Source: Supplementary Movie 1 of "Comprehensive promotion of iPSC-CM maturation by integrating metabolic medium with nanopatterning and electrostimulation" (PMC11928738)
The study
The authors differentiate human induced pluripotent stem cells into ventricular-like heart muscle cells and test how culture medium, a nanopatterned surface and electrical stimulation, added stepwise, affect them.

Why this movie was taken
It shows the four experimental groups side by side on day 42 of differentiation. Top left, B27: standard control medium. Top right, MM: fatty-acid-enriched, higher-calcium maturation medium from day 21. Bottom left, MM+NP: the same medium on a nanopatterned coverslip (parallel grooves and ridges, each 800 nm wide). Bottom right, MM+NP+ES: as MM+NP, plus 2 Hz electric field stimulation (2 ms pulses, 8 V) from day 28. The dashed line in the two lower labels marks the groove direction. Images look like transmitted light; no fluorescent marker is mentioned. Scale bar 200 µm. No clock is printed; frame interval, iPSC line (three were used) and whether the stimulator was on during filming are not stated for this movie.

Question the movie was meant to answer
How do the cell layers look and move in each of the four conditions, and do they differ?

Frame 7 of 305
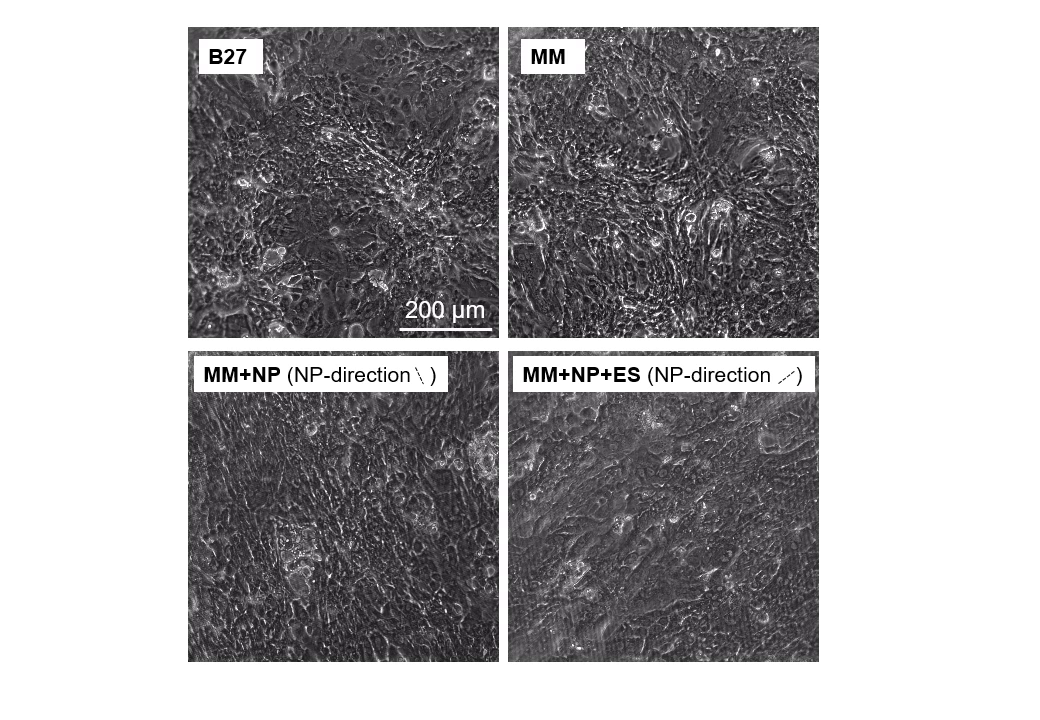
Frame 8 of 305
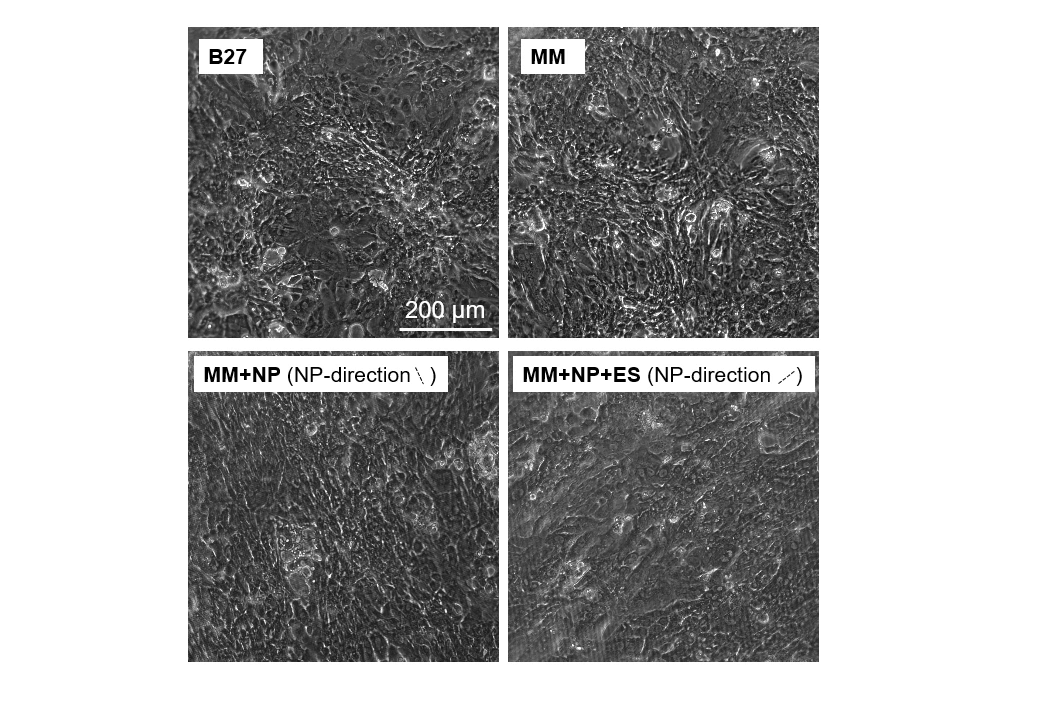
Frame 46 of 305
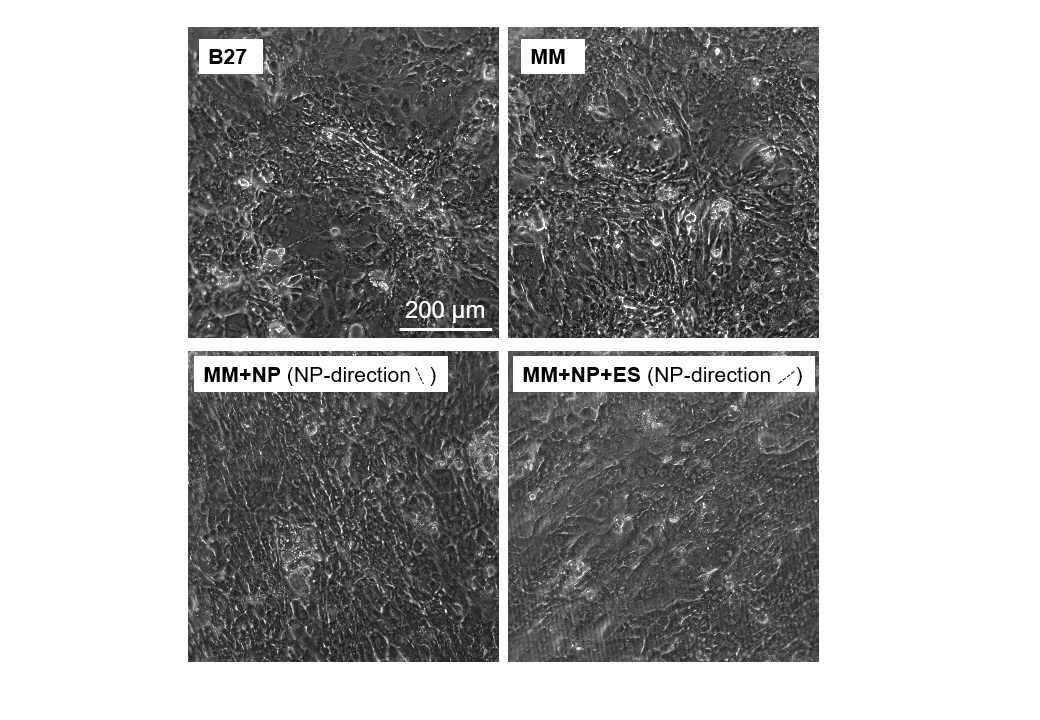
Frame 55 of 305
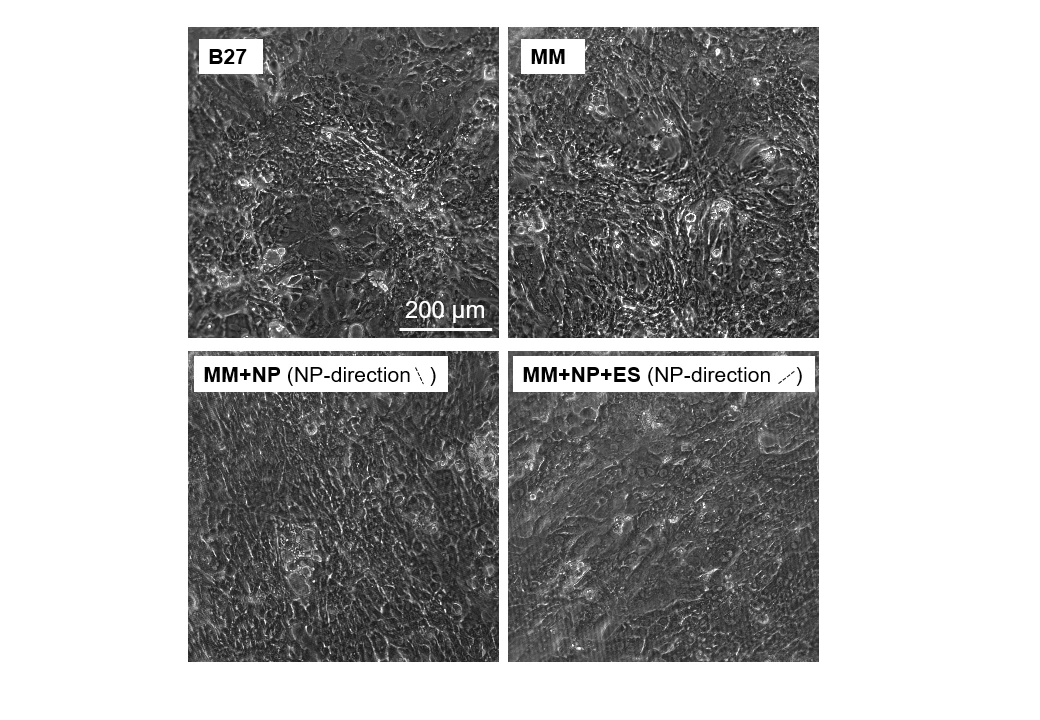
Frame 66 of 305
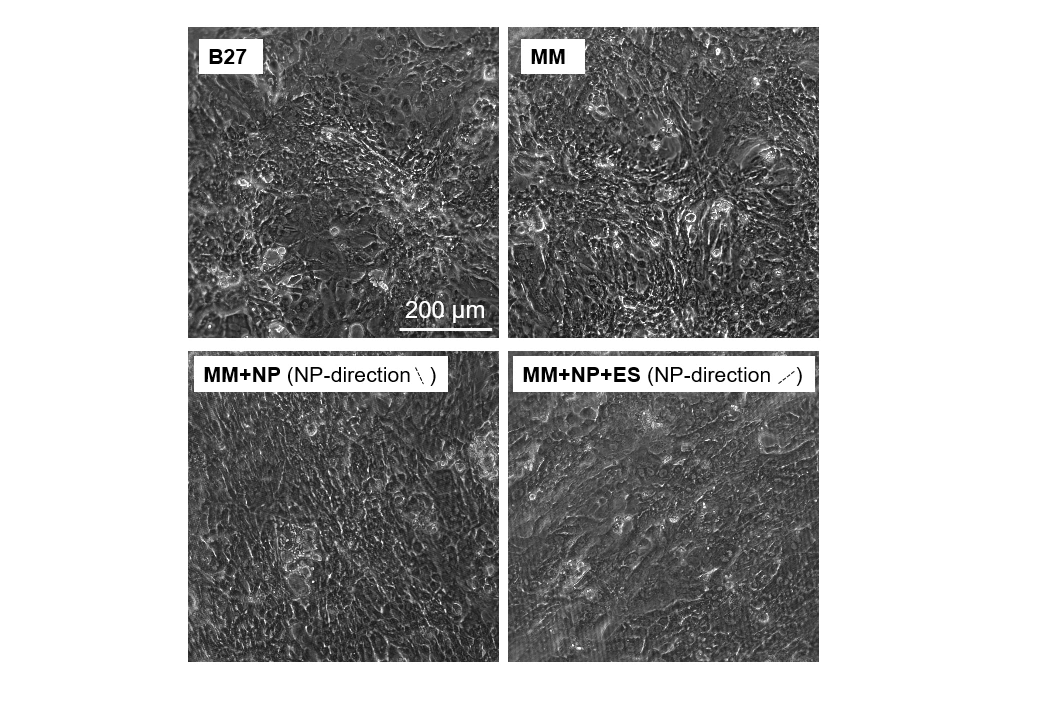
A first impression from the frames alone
Patchy beat-to-beat alternans, with some patches reversing direction on every second stroke. Seen: strokes come about every 15.3 frames, but in some patches the size, and sometimes the direction, repeats only every second stroke (30.6 frames), through the whole movie. Frame sampling is an unlikely cause: a 0.3-frame slip per beat would repeat after roughly three beats, not two. Established: fast rates can produce calcium or action-potential alternans, and neighbouring regions can alternate out of phase. Inference: a patch that reverses may contract on one pulse and fail or weaken on the next, so stronger neighbours stretch it. The cause may be slow calcium-release recovery, or 2:1 capture in those patches. If so, a sheet that looks captured at 2 Hz could contain cells working at 1 Hz, and the training stimulus would not be uniform.

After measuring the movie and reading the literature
Some muscle-cell islands contract on every second beat
In the one filmed field of lab-grown human heart cells that had been trained at two beats per second, five small islands shortened mainly on every second stroke, and three of them were stretched on the skipped stroke; why is untested.

The cause cannot be tested here: the movie has no voltage, calcium or stimulus marker. What can be seen is that, in one field of one electrically trained sheet (MM+NP+ES), five small islands shorten mainly on every second stroke.

Displacement repeats best every 30.62 frames, two strokes. Sheet positions one, three or five strokes apart differ; two, four or six apart nearly match. Three strokes fall on almost whole frames, so frame sampling is not the reason. Codec keyframes come every 30 frames, a near-coincidence, but 30.0 fits badly and island phase stays locked to 30.62. None of the 3 slower panels alternates comparably, though each holds few beats and none is paced at this rate.

Strain shows where tissue shortens. Of six candidate cores, five shorten 2-4% on stroke A and one does not. On B, three of the five are stretched by 0.7-1.7%, one is still, one shortens slightly. A region selected for low alternation shortens 2.2% on both strokes. The first reader's reversal is real but covers 3% of moving area, in two islands. The cores share a parity partly because they were sorted by phase; one small zone shortens on the opposite stroke, and similar areas are A- and B-dominant, so discordant phase is not excluded.

Best explanation: few-cell clusters respond 2:1, or nearly so, while much of the sheet follows 1:1, and neighbours stretch some of them. The stretching by neighbours is inferred. Electrical 2:1 capture is plausible: action potentials measured in this group at 0.5 Hz have a median near 520 ms and reach about 1,080 ms, against a 500 ms interval, and the MM+NP trace beats at 1 Hz under 2 Hz drive. Calcium-release alternans is about as hard to exclude. Slow relaxation may contribute: four of five cores are not 90% relaxed when the next stroke comes, though one is.

The paper scores all 15 cultures of this group as captured and the text search found no alternans. Yet Supplementary Fig. 2c plots alternating peaks, about 8 and 10 µm/s, for this group at 2 Hz. The rhythm is thus in print, unremarked; the spatial pattern is in none of the figures I opened (2, 4, 5, 10, Supplementary 2). Fig. 1 was not opened. The nearest paper, PMC11666346, reports drug-induced alternans in all regions of human sheets; islands of alternans are known in rat monolayers (PMC4829862). What is left as new is drug-free, local, near 2:1 shortening during training, in five islands of one field. Voltage-plus-calcium recording with stepped rate and pulse amplitude would settle the cause.

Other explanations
1. Calcium-release alternans with an action potential on each pulse, about 30%. For: alternation is partial at (657,488); Supplementary Fig. 2c alternates at whole-field level. Against: nothing decisive; untested.
2. Slow mechanical relaxation limiting the second stroke, about 10%, may coexist. For: four of five cores reach 90% relaxation only 15.8-24.5 frames after onset, later than the 15.3-frame interval, and (599,447) is slow to peak (8.2 vs 5.0 frames). Against: all five are more than half relaxed by about 10-13 frames, and (786,472) is 90% relaxed at 12.0, before the skipped stroke.
3. Weak local field or poor coupling, about 10%. For: islands are a few cells wide. Untested.
4. Purely passive motion from outside the field, under 5%: five separate cores with local strain and rims speak against it.
5. Video artefact, under 2%: period 30.62 not 30.0, three-stroke lag mismatched, other panels clean.

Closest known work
Nearest: PMC11666346 (opened, passages). hiPSC-CM sheets alternate strong/weak after isoproterenol, paced at 1.5 Hz or spontaneous. Same: human iPSC-CM contractile alternans. Differs: drug-induced, present in all ROIs and within single cells, and the authors argue against a partial lack of contraction in the sheet. Left as new: drug-free islands with near 2:1 shortening, in a sheet during 2 Hz training, with stretch on the skipped stroke.
PMC4829862 (opened, passages): islands of APD alternans in rat monolayers with reduced Cx43 and myofibroblasts, some beside large areas without alternans. Differs: rat, voltage, opposite-phase islands; no mechanical map in the passages.
PMC9299844 (opened, passages): on rigid surfaces, modelled high-calcium cells shorten and stretch weaker neighbours. Same: stretch mechanism; differs: within one beat.
PMC9061684 (opened, passages): isolated iPSC-CM; AP alternans almost absent in controls, present in a DCM mutant.
PMC4290493 (opened, passages): calcium kinetics differ between adjacent mouse myocytes; alternans only cited in the passages. PMC7511828 (opened): no match for alternans terms. PMC11458432: abstract opening only.

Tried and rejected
Keyframe artefact: jumps every 30 frames nearly match two strokes, but fit and phase give 30.62. Frame-sampling slip: rejected by the three-stroke lag. Stage motion: too small. Brightness/sharpness as a focus test: inconclusive, components at 30.62 and 30.0 frames are similar, so a small focus contribution is not excluded. Whole-field speed A/B = 1.13: not used, because A strokes fall near keyframes and A falls from 7.74 to 6.65 µm/s while B stays at 6.2-6.5. Shared parity of all islands: withdrawn as a claim, since sorting was by phase and one small zone runs the other way. A sixth candidate core failed.

